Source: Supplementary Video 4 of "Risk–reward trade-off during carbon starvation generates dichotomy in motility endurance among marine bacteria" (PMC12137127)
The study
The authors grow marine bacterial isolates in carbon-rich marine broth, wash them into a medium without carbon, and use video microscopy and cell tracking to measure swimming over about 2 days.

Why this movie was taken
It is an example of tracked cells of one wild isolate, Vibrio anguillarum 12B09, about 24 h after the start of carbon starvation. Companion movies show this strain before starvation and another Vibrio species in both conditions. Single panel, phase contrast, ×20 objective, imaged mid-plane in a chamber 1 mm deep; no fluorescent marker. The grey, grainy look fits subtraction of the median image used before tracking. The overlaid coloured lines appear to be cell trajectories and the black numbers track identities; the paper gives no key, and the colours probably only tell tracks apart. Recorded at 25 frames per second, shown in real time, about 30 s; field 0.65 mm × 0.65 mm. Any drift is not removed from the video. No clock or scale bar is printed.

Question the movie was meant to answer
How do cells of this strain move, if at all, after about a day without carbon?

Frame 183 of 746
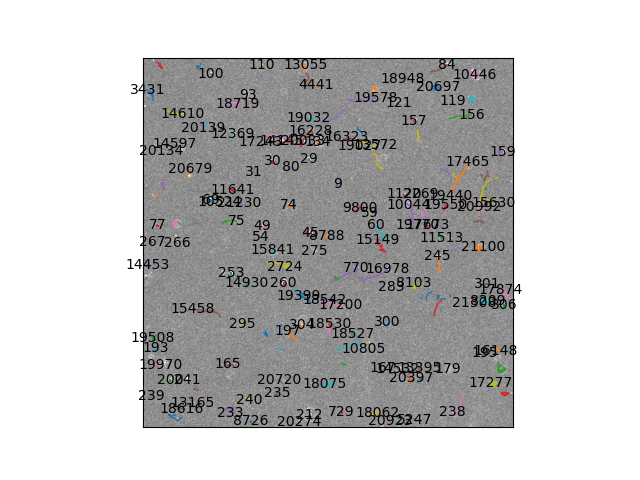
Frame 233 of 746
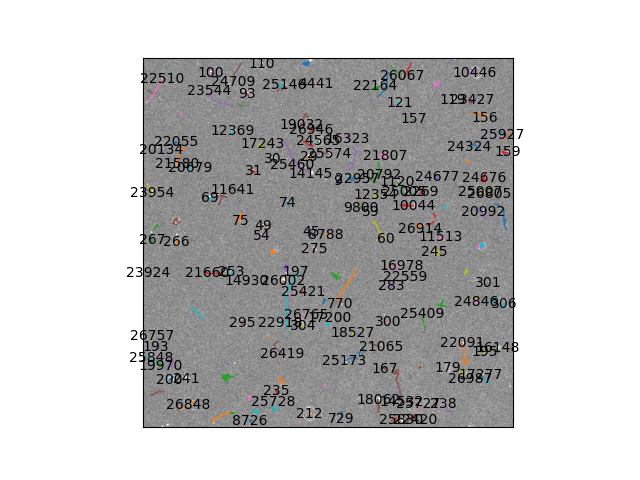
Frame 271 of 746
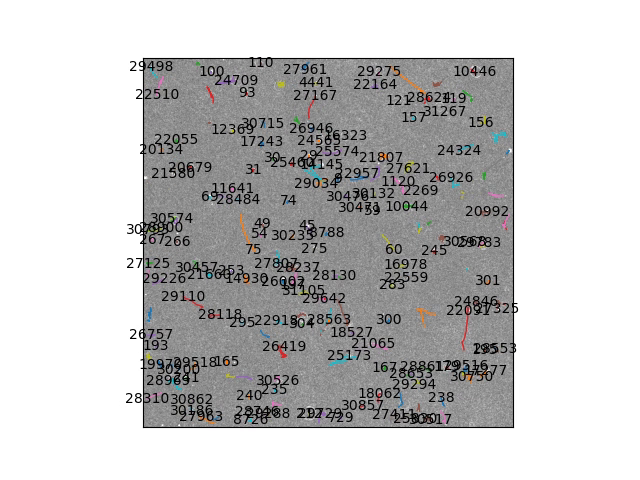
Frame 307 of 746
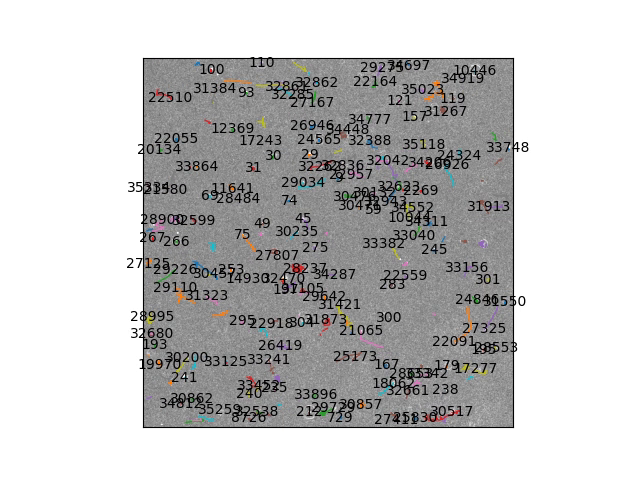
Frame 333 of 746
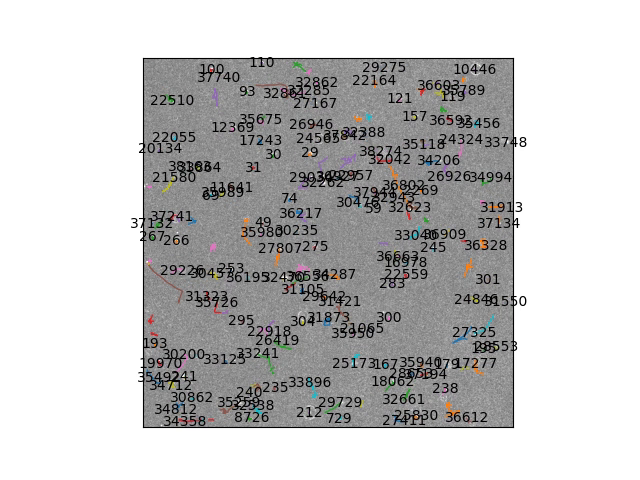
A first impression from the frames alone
Starved cells rest for 7–10 s and then swim at full speed. Frames: 245 finishes a run by frame 233, then its label moves only as much as passive neighbours 74 and 300 until about frame 447. It then swims at about 50 µm/s. 22559 also moves no more than the passive objects from about frame 213 to 389–404, then runs at about 30 µm/s. Established: a vibrio polar motor needs a sodium gradient to turn. Inference: rests this long exceed ordinary turns, so they may be a gated motor-off state (brake, stator release or a gradient threshold) that saves energy under starvation. The background does not mention such a state.

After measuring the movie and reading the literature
Some starved bacteria rest for seconds, then swim
After a day without carbon, three clearly followed Vibrio anguillarum cells drifted passively for about 7–10 seconds and then swam off, so at least a few of the cells that look non-motile are swimmers that are pausing.

Two things are untested. Whether starvation causes these rests cannot be decided: the fed movie has only 48 label tracks with a rest of at least 3 s, with 0 clean restarts where about 0.9 would be expected, and one fed cell pauses about 2 s and resumes. Whether the motor stops cannot be seen without labelled flagella.

What is seen is narrower and solid. Three cells in this movie drift and then swim. Cell 245 ends a 26 µm run near frame 191, drifts for about 10 s at a 1-s net speed of 1.8 µm/s, close to passive neighbours, and then swims 154 µm at 47 µm/s. Cell 22559 drifts about 7 s and runs 25 µm at 22 µm/s. Cell 197 drifts for the first 6.6 s and leaves at 48 µm/s. A fourth, 22918, restarts more slowly. These are a minimum among 161 automatically read resting labels, not a rate.

The main danger is a passing swimmer taking a passive cell's number. That happens: label 212, and fed labels 73 and 20780, leave while a new number appears behind. For the three clean cases nothing is left behind. A swimmer does pass 15 µm from 245 before it restarts, but both are visible separately. Against the reading, 245 is slightly more mobile at rest than passive objects, and its label blinks just after it stops.

The overlay-free panel of the same strain in Video 6 gives one clear case, an isolated cell that drifts 4.7 s and then swims 51 µm, and three after shorter rests. Nine non-motile panels give nine detector hits; none is a restarting cell, as all lie on stripes or halos. Several 12B09 hits are also unclean, so the hit ratio is not a pause rate.

The source anticipates the idea. It infers pausing because more cells have flagella than swim (Fig. 2 shows this in sister strain FS144), suggests a clutch-like mechanism, and says pause duration could not be determined reliably. Its Figs 1 and 2 and ED Figs 2, 5 and 6 show population values only. Pausing is known in Pseudomonas aeruginosa, while Vibrio cholerae tracking found slowing but no stops. What remains new is small: a few directly seen pauses of seconds in this strain, implying that some apparently non-motile cells are resting swimmers. An energy-saving gate is speculation.

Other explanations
1. Label swap. FOR: 3 proven swaps (212; fed 73 and 20780); the label of 245 blinks after it stops. AGAINST: 0 of the 3 clean cases leaves an object or new label behind, and V6 track 16 is an isolated cell without overlay. About 0.07 for 245's restart.
2. Swimming along the optical axis looks like rest. AGAINST: at 20–50 µm/s for 7–10 s a cell would leave focus. About 0.03 (inference).
3. Very frequent reversals or wiggling in place with the motor on. FOR: 245 is slightly more mobile than passive objects; the paper plots more frequent reorientation under starvation; in P. aeruginosa pauses in agar the flagellum stays active. Not excluded; about 0.25.
4. Ordinary pausing independent of starvation. FOR: fed label 136 moves only 5 µm in about 2 s, then goes at 20 µm/s. AGAINST: no long fed case, but about 0.9 expected. Open; about 0.5 or more.
5. Brief attachment to unseen material. AGAINST: mid-plane; resting objects follow the drift. About 0.05.
6. Detection noise. AGAINST: 0 of 9 control hits is a cell swimming away, and the runs in the clean cases are 25–154 µm long.

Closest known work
PMC12137127 (source, opened): nearest. Same strain and condition; proposes pausing with a clutch-like mechanism from population data. New here: a few directly seen restarts with durations.
PMC13188907 (opened at passages): P. aeruginosa, one polar flagellum, pauses (example about 30 s) and resumes in agar; under 1% of motility events in liquid, but persists in liquid after agar culture via c-di-GMP/FlgZ. Differs: confinement, not starvation; flagellum active during the pause.
PMC8478464 (now opened at passages): V. cholerae 3D tracking in rich-grown cells. It sees brief decelerations, but 'swimming never appears to stop'; cites pauses in P. putida, P. aeruginosa, Azospirillum, E. coli and Rhodobacter. Differs: our cells do stop displacing, for seconds; it discards tracks below 20 µm/s average, so long pauses would be missed.
PMC9198570 (abstract only): Rhodobacter sphaeroides, short stops with a locked motor.
PMC9973297 (opened at passages): motile and non-motile E. coli differ in membrane potential; no rest-to-run switching in the passages read.
Wei & Bauer 1998 (starved Rhizobium) and Yawata 2020 are cited by the source on pausing; not opened.

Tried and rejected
Automatic label count of restarts (20 hits at 7 s or more) rejected as a rate: many are misread labels, others swaps. Label 30235 dropped (overlapping labels). Low-threshold Video 6 tracking (58 hits) rejected as noisy. V6 tracks 15, 63, 70, 225, 344 not counted; 40, 133, 147, 224, 233, 278 have short slow phases of under about 1.1 s of low windowed motion and were not scored. My first report treated the 15-to-9 hit ratio as support; inspection shows the control hits are stripes and halos, so I use it only as a specificity check. I also had listed PMC8478464 from its citation as a pausing paper; opening it shows it reports slowing, not stopping. The first fed OCR run timed out and was repeated.

